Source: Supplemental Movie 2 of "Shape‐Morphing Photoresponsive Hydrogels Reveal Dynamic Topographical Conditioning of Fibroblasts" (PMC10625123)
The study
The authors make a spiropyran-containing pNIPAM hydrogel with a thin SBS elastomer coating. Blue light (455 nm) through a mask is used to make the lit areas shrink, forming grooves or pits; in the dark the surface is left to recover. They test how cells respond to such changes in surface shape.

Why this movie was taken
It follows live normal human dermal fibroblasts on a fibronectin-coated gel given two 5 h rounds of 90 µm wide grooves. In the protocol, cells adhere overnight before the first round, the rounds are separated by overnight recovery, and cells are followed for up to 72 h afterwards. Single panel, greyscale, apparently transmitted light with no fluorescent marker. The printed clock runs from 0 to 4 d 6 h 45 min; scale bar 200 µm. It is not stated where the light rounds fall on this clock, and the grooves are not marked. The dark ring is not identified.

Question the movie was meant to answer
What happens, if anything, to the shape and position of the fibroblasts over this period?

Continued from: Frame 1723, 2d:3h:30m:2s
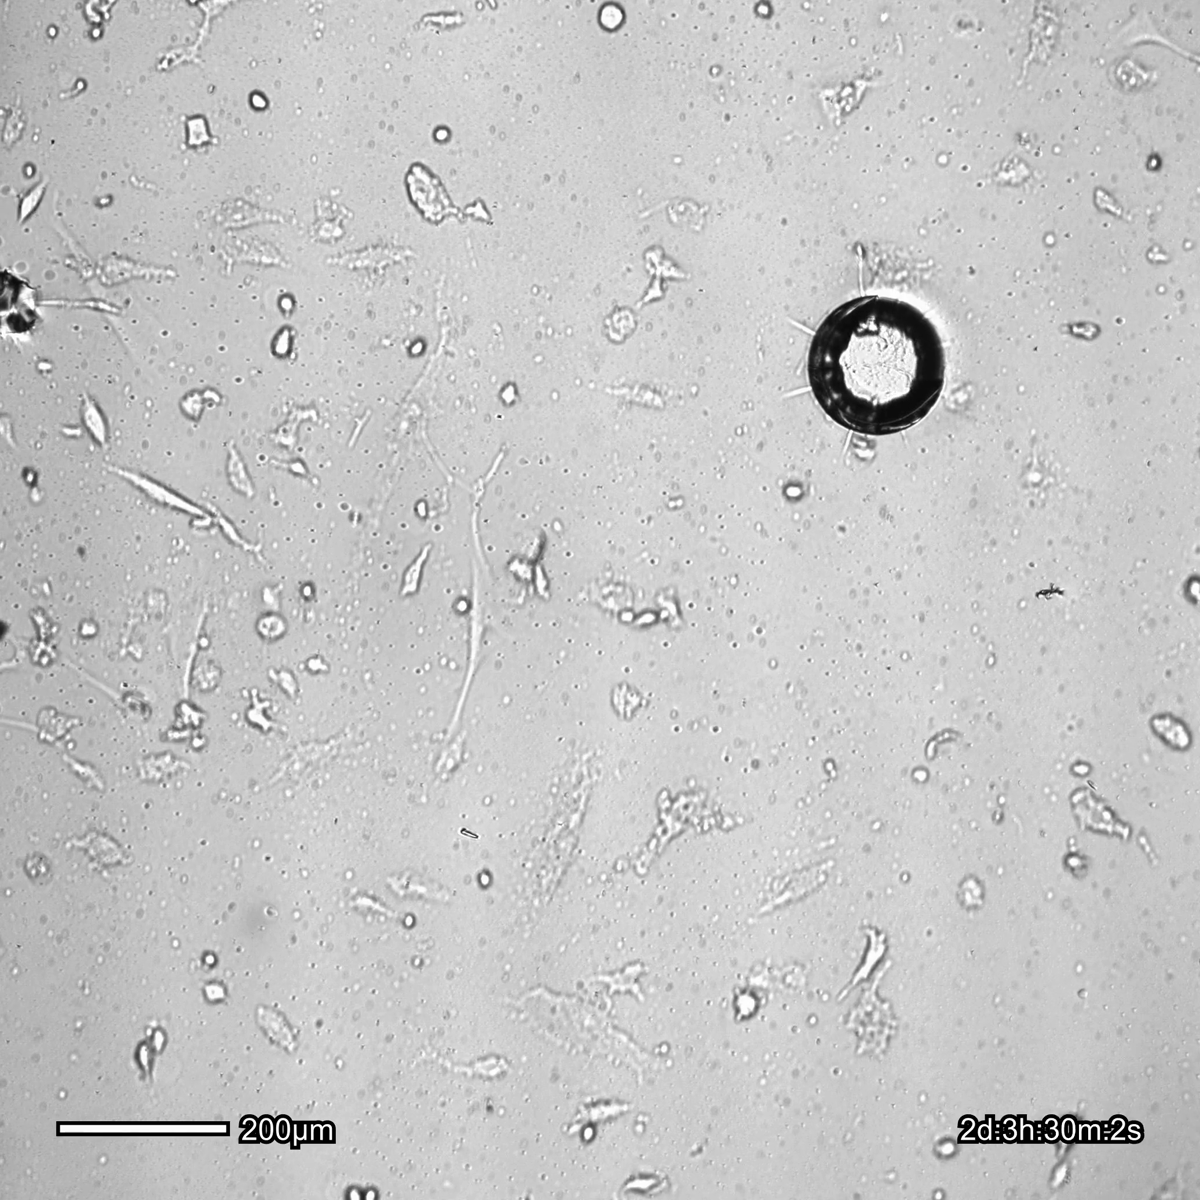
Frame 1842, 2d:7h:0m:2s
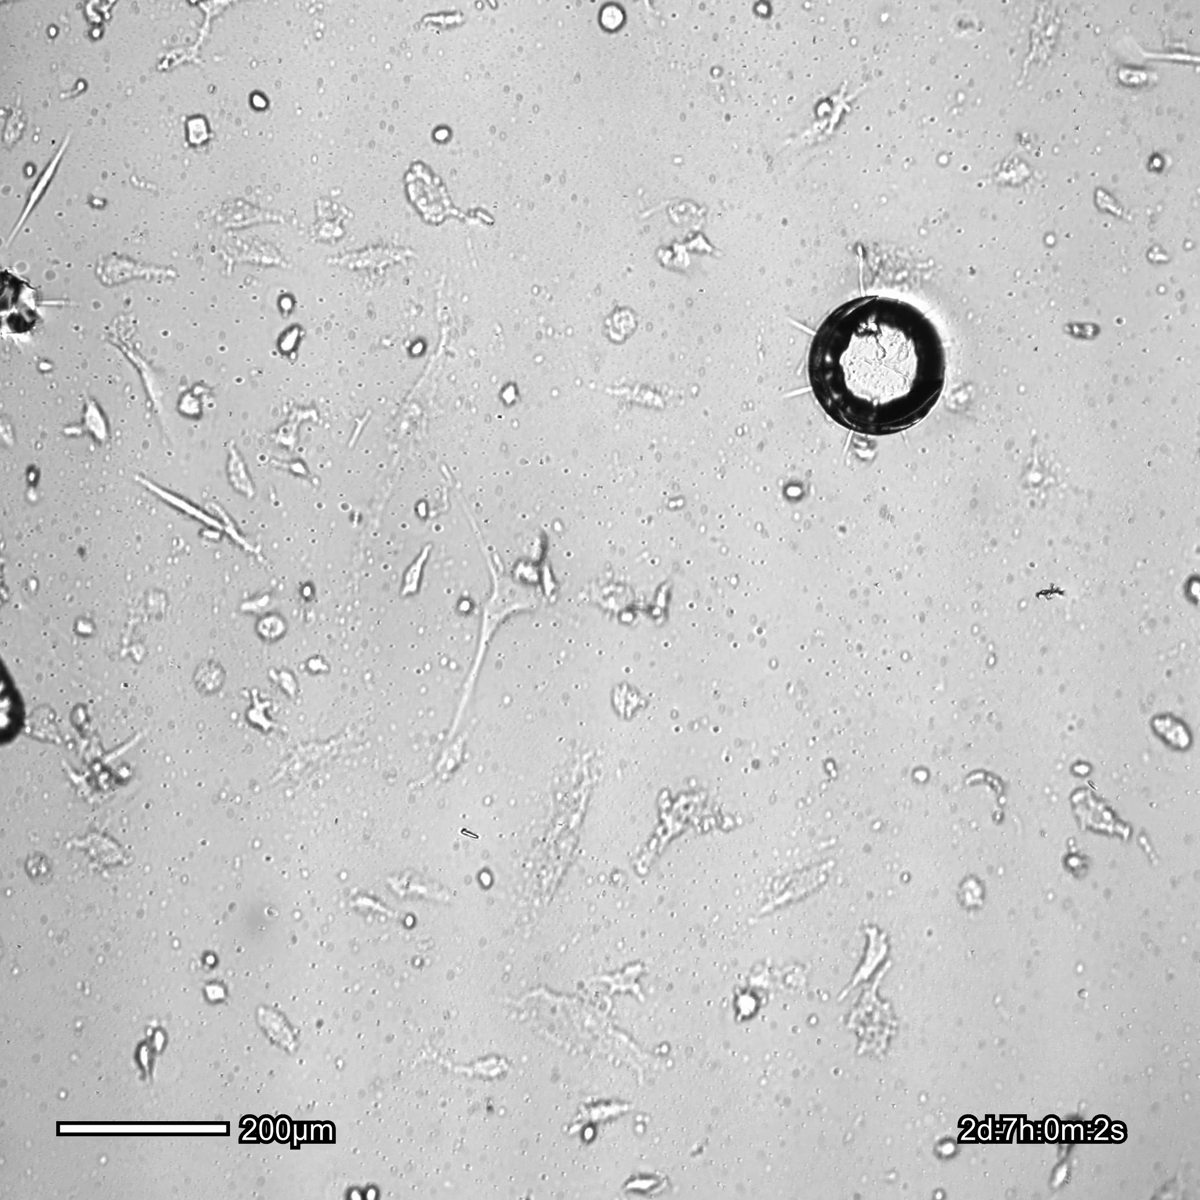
The motile fibroblasts remodel by trading one anchorage for another. The very long cell loses one arm of its upper fork by about 5 h 15 min, while its lower end stays anchored. Between 6 h and 7 h it spreads a broad triangular side protrusion toward the central cluster, so actin assembly has probably shifted to its flank, well away from either tip.

At the lower left, a cell attached to a small clump first fills out its thin process into a thick spindle, then shortens sharply after 5 h 15 min. The clump meets a granular cell that had kept its place from the start and moves about 100 µm, and by 7 h this cell and a granular spindle nearby are gone from their sites. Contractile pulling by attached cells probably swept them up, though the dark mass entering at the edge could be dragging the whole group. Fixed granular cells can thus be dislodged.

Near the upper-left aggregate, one cell separates as a free spindle and another lengthens to about 150 µm. The upper-field pair has left its rounded neighbour, so that contact did not hold.

Most other cells remain fixed, without a shared axis.

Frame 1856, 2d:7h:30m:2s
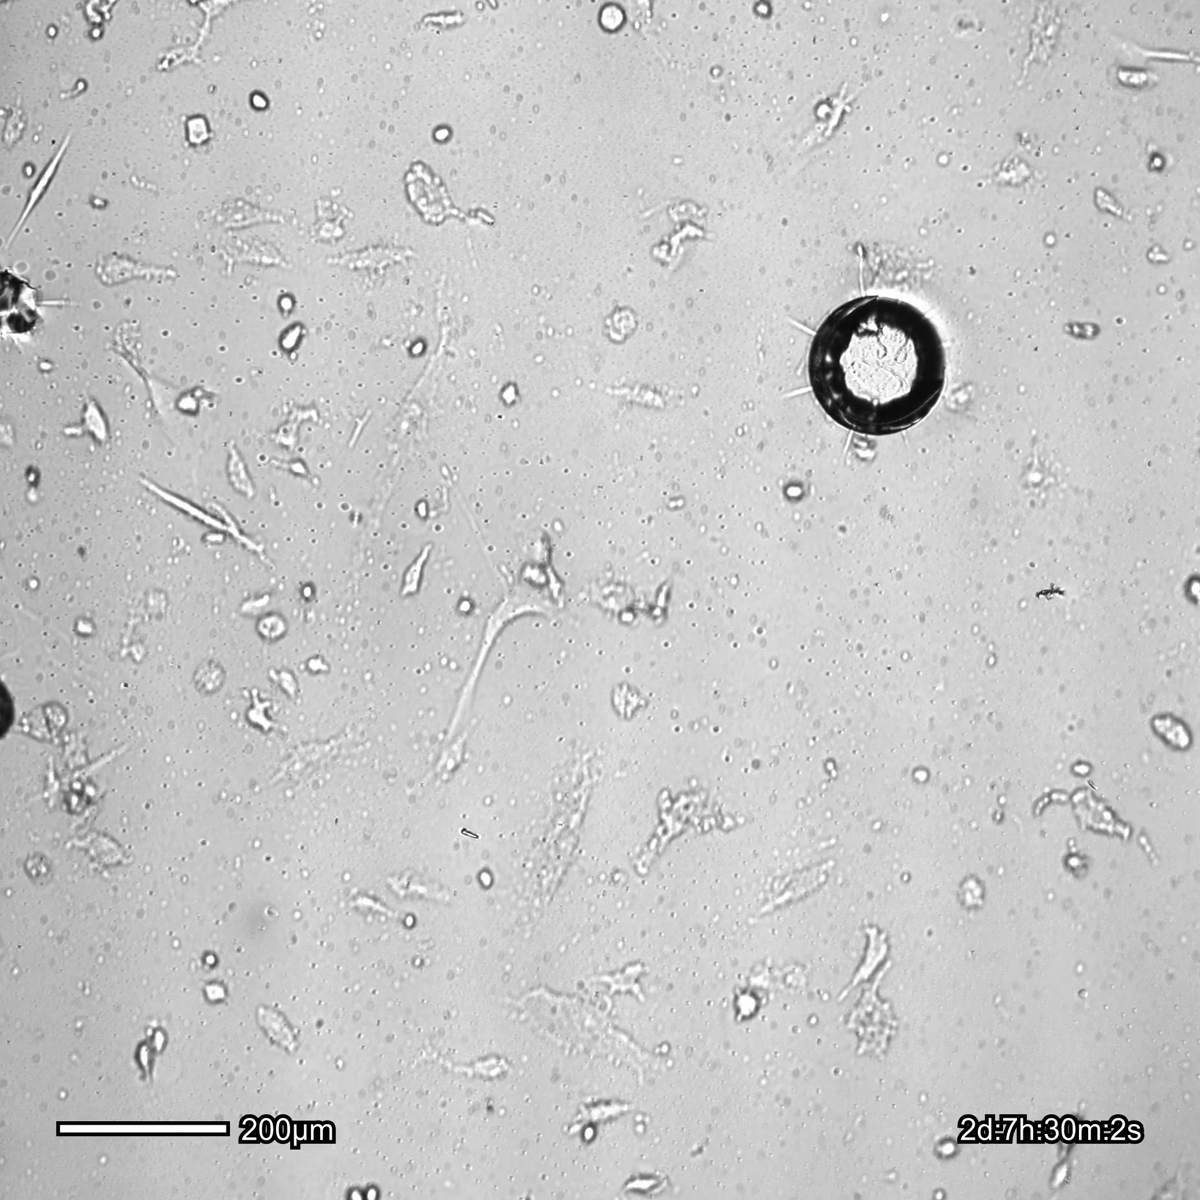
The very long fibroblast now commits to the anchorage it built toward the central cluster. Its remaining upper arm narrows by 7 h 15 min and is only a faint, broken thread by 7 h 30 min, while the flank protrusion thickens into one curved shaft running to the still-anchored lower end. Membrane and cytoplasm have probably drained from the arm, leaving retraction fibres stuck to the film, so this turn completes the exchange of grips.

At the left, the spindle beside a compact bright cell broadens its side and then appears to touch that neighbour, a probable new protrusion. The lower-left clump moves roughly 40 µm toward the edge as the dark mass recedes, which favours the mass pulling its attached cells.

Far to the right, the crescent stays put for 15 min, then apparently jumps about 75 µm to lie against a granular cell; drift or tugging could explain it.

Most cells remain fixed, and these moves share no axis.

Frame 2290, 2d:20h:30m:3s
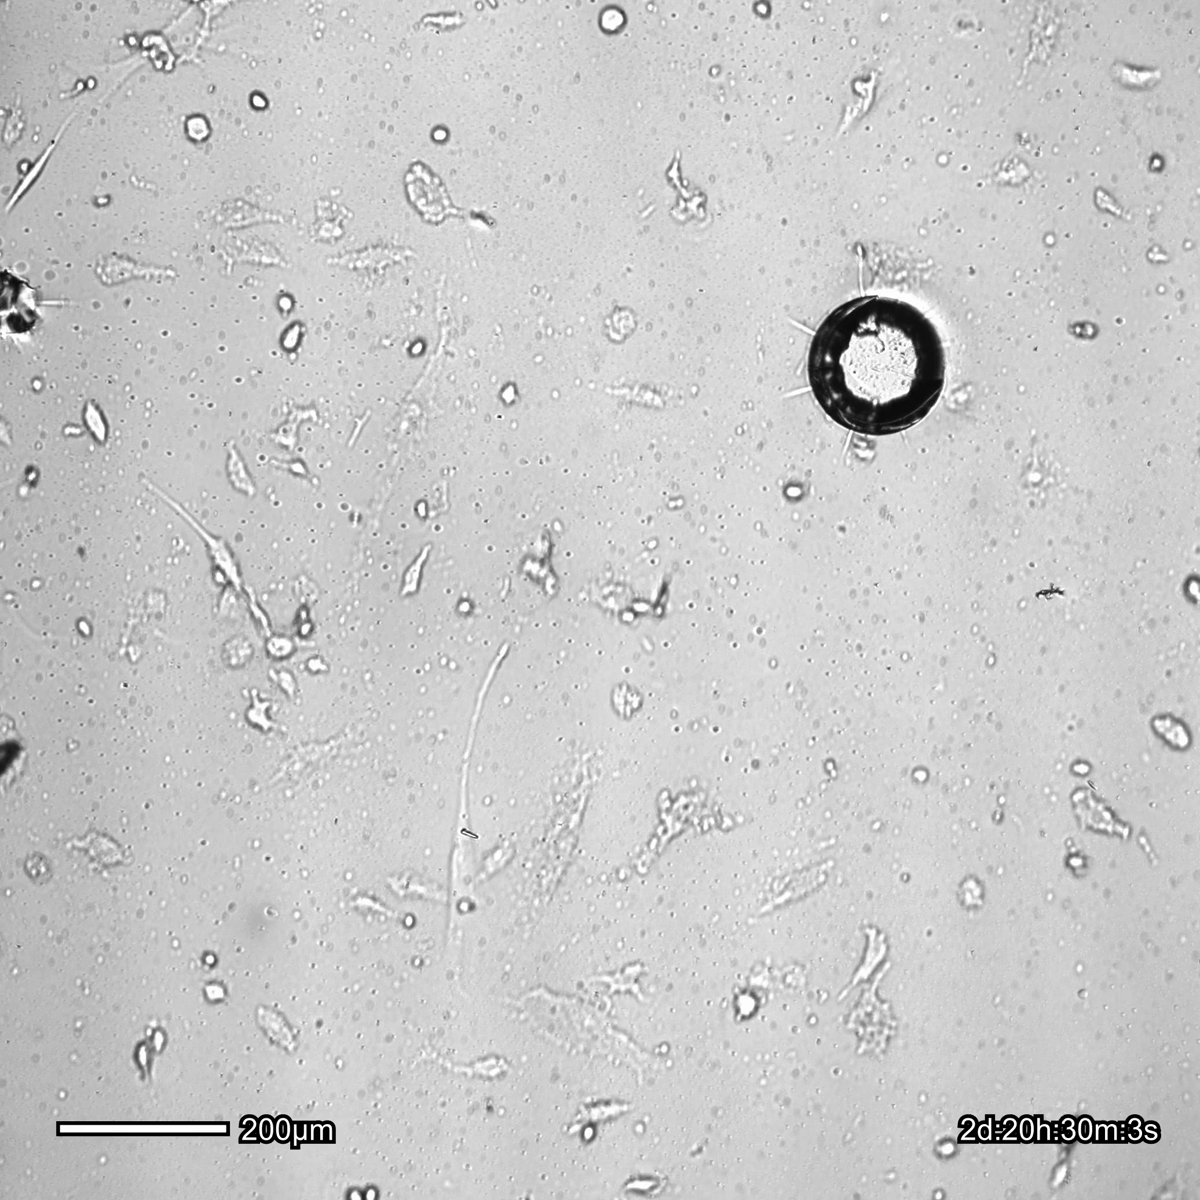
The very long fibroblast completes a slow cycle of front advance and rear release, and drags a granular neighbour along. Its lower end advances about 250 µm and its body follows, but the thin tail runs through the cluster until about 19 h 30 min. By 20 h the tail tip is free, yet the cell still spans roughly 400 µm. Rear adhesions have probably yielded last under myosin pull, so the grip at the cluster served as the rear. The granular cell at its lower end, fixed until now, hangs on its side like a branch from about 14 h and ends roughly 140 µm farther on, so the crawler's traction overcame its attachment. A small round body near the front also shifts once the cell reaches it.

At the left, cells carrying a compact bright body come down onto the spindle by 11 h 45 min. The resulting chain, possibly several cells, reaches about 250 µm, and two nearby round bodies shift, suggesting contact and traction. The lower-left clump leaves at the edge. A granular triangular cell there holds until about 13 h 30 min, then shifts to the edge alongside the dark mass.

Most cells remain fixed, and the mobile cells' paths differ, so guidance is still unsupported.

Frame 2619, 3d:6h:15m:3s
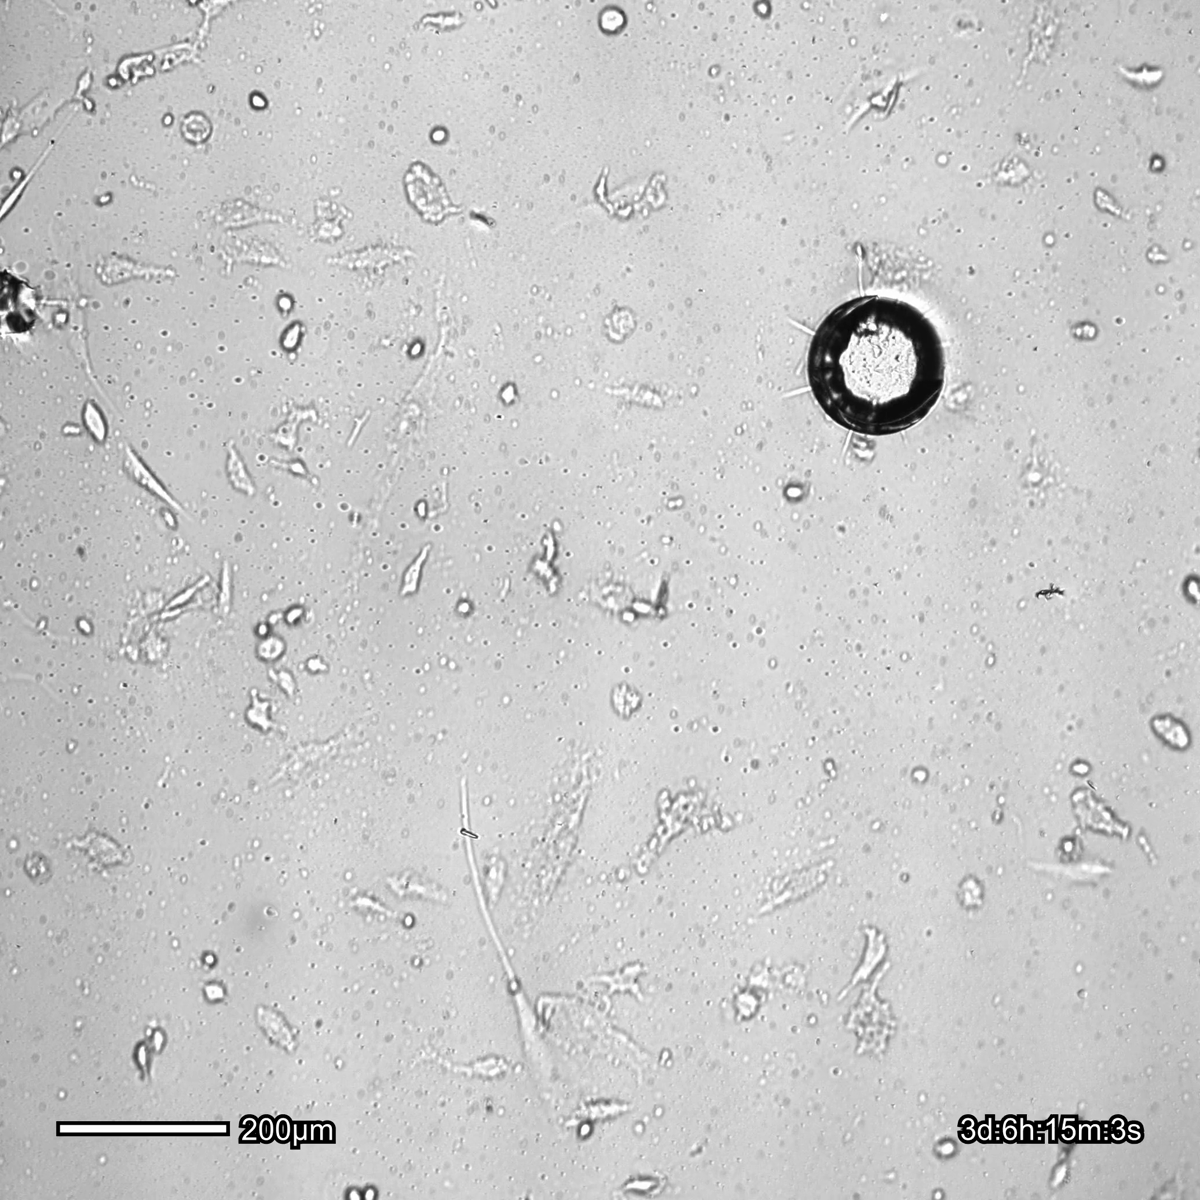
The long fibroblast keeps crawling, and its pull shows on a spread granular neighbour. From about 3 d 2 h, as the front veers past, that neighbour's near corner peels back into dark folds while the rest of its outline stays put, so traction is lifting the edge of a cell that holds elsewhere. Its rear moves in steps: the tail pulls in roughly 75 µm in under two hours, then creeps a similar distance over the next eight, as if a few strong rear adhesions ruptured and weaker ones slid. The front advances about 150 µm. A small round body travels about 100 µm with it while a debris sliver it passes stays put, so the cell, not film drift, is the likely carrier. The granular cell it had dragged is left behind.

At the left, the chain breaks by 23 h 45 min, confirming that it held several cells. Slender cells below turn toward a granular neighbour, and a round body ends about 100 µm nearer to it, probably hauled. The upper-left aggregate throws out a process of about 250 µm by 3 d 2 h, still visible at 4 h 45 min but gone by the end.

A slender cell from the right edge reaches the sphere beside the branched cell by 3 h 15 min. Headings differ, so groove guidance is still unsupported.

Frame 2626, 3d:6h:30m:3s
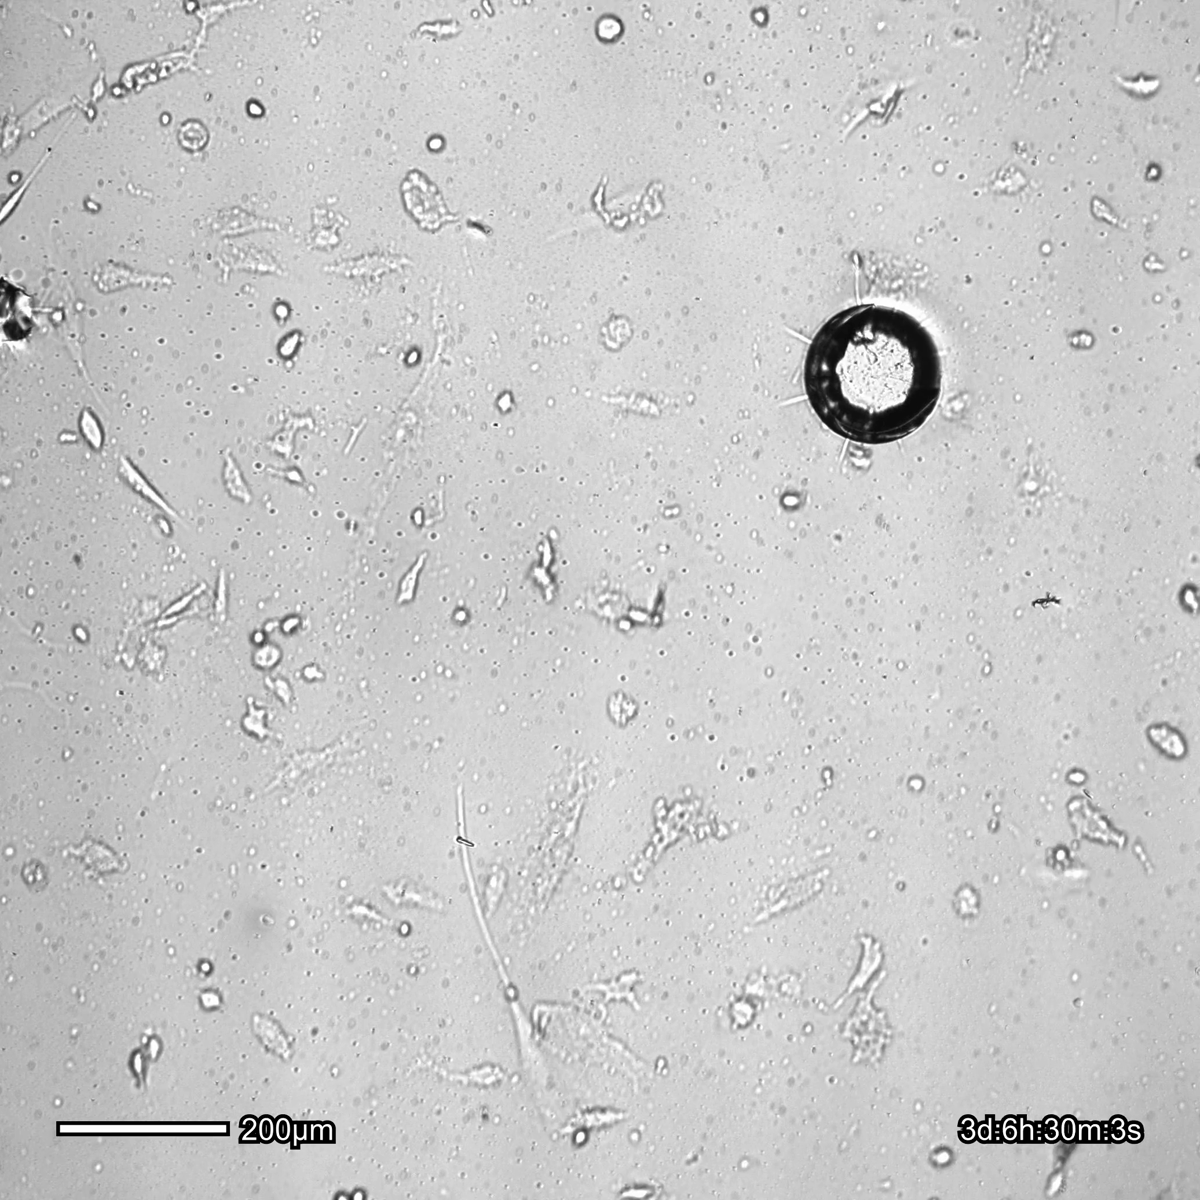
The slender fibroblast that came in from the right edge lets go at its outer end and pulls back toward the round body it has reached. Within 15 minutes it shortens from about 100 to 65 µm, mostly from the end farther from that body, which is the sphere that has sat beside the branched cell since the first hours. Adhesions at the far end have probably failed and myosin has reeled in the process. The cell also turns fainter and loses its crisp outline, so it may have flattened or tilted out of focus. The sphere stays beside it.

In the upper-left chain, a small cell slides 10–20 µm toward its granular neighbour, which shortens slightly at the facing end. Local pulling between attached cells would explain this, though independent crawling is possible.

The very long fibroblast keeps its tail tip, body and front in place once the shared field drift of about 10 µm is removed, so its rear is between steps. Most other cells are unchanged, and with only isolated local movements there is still no evidence of groove guidance.

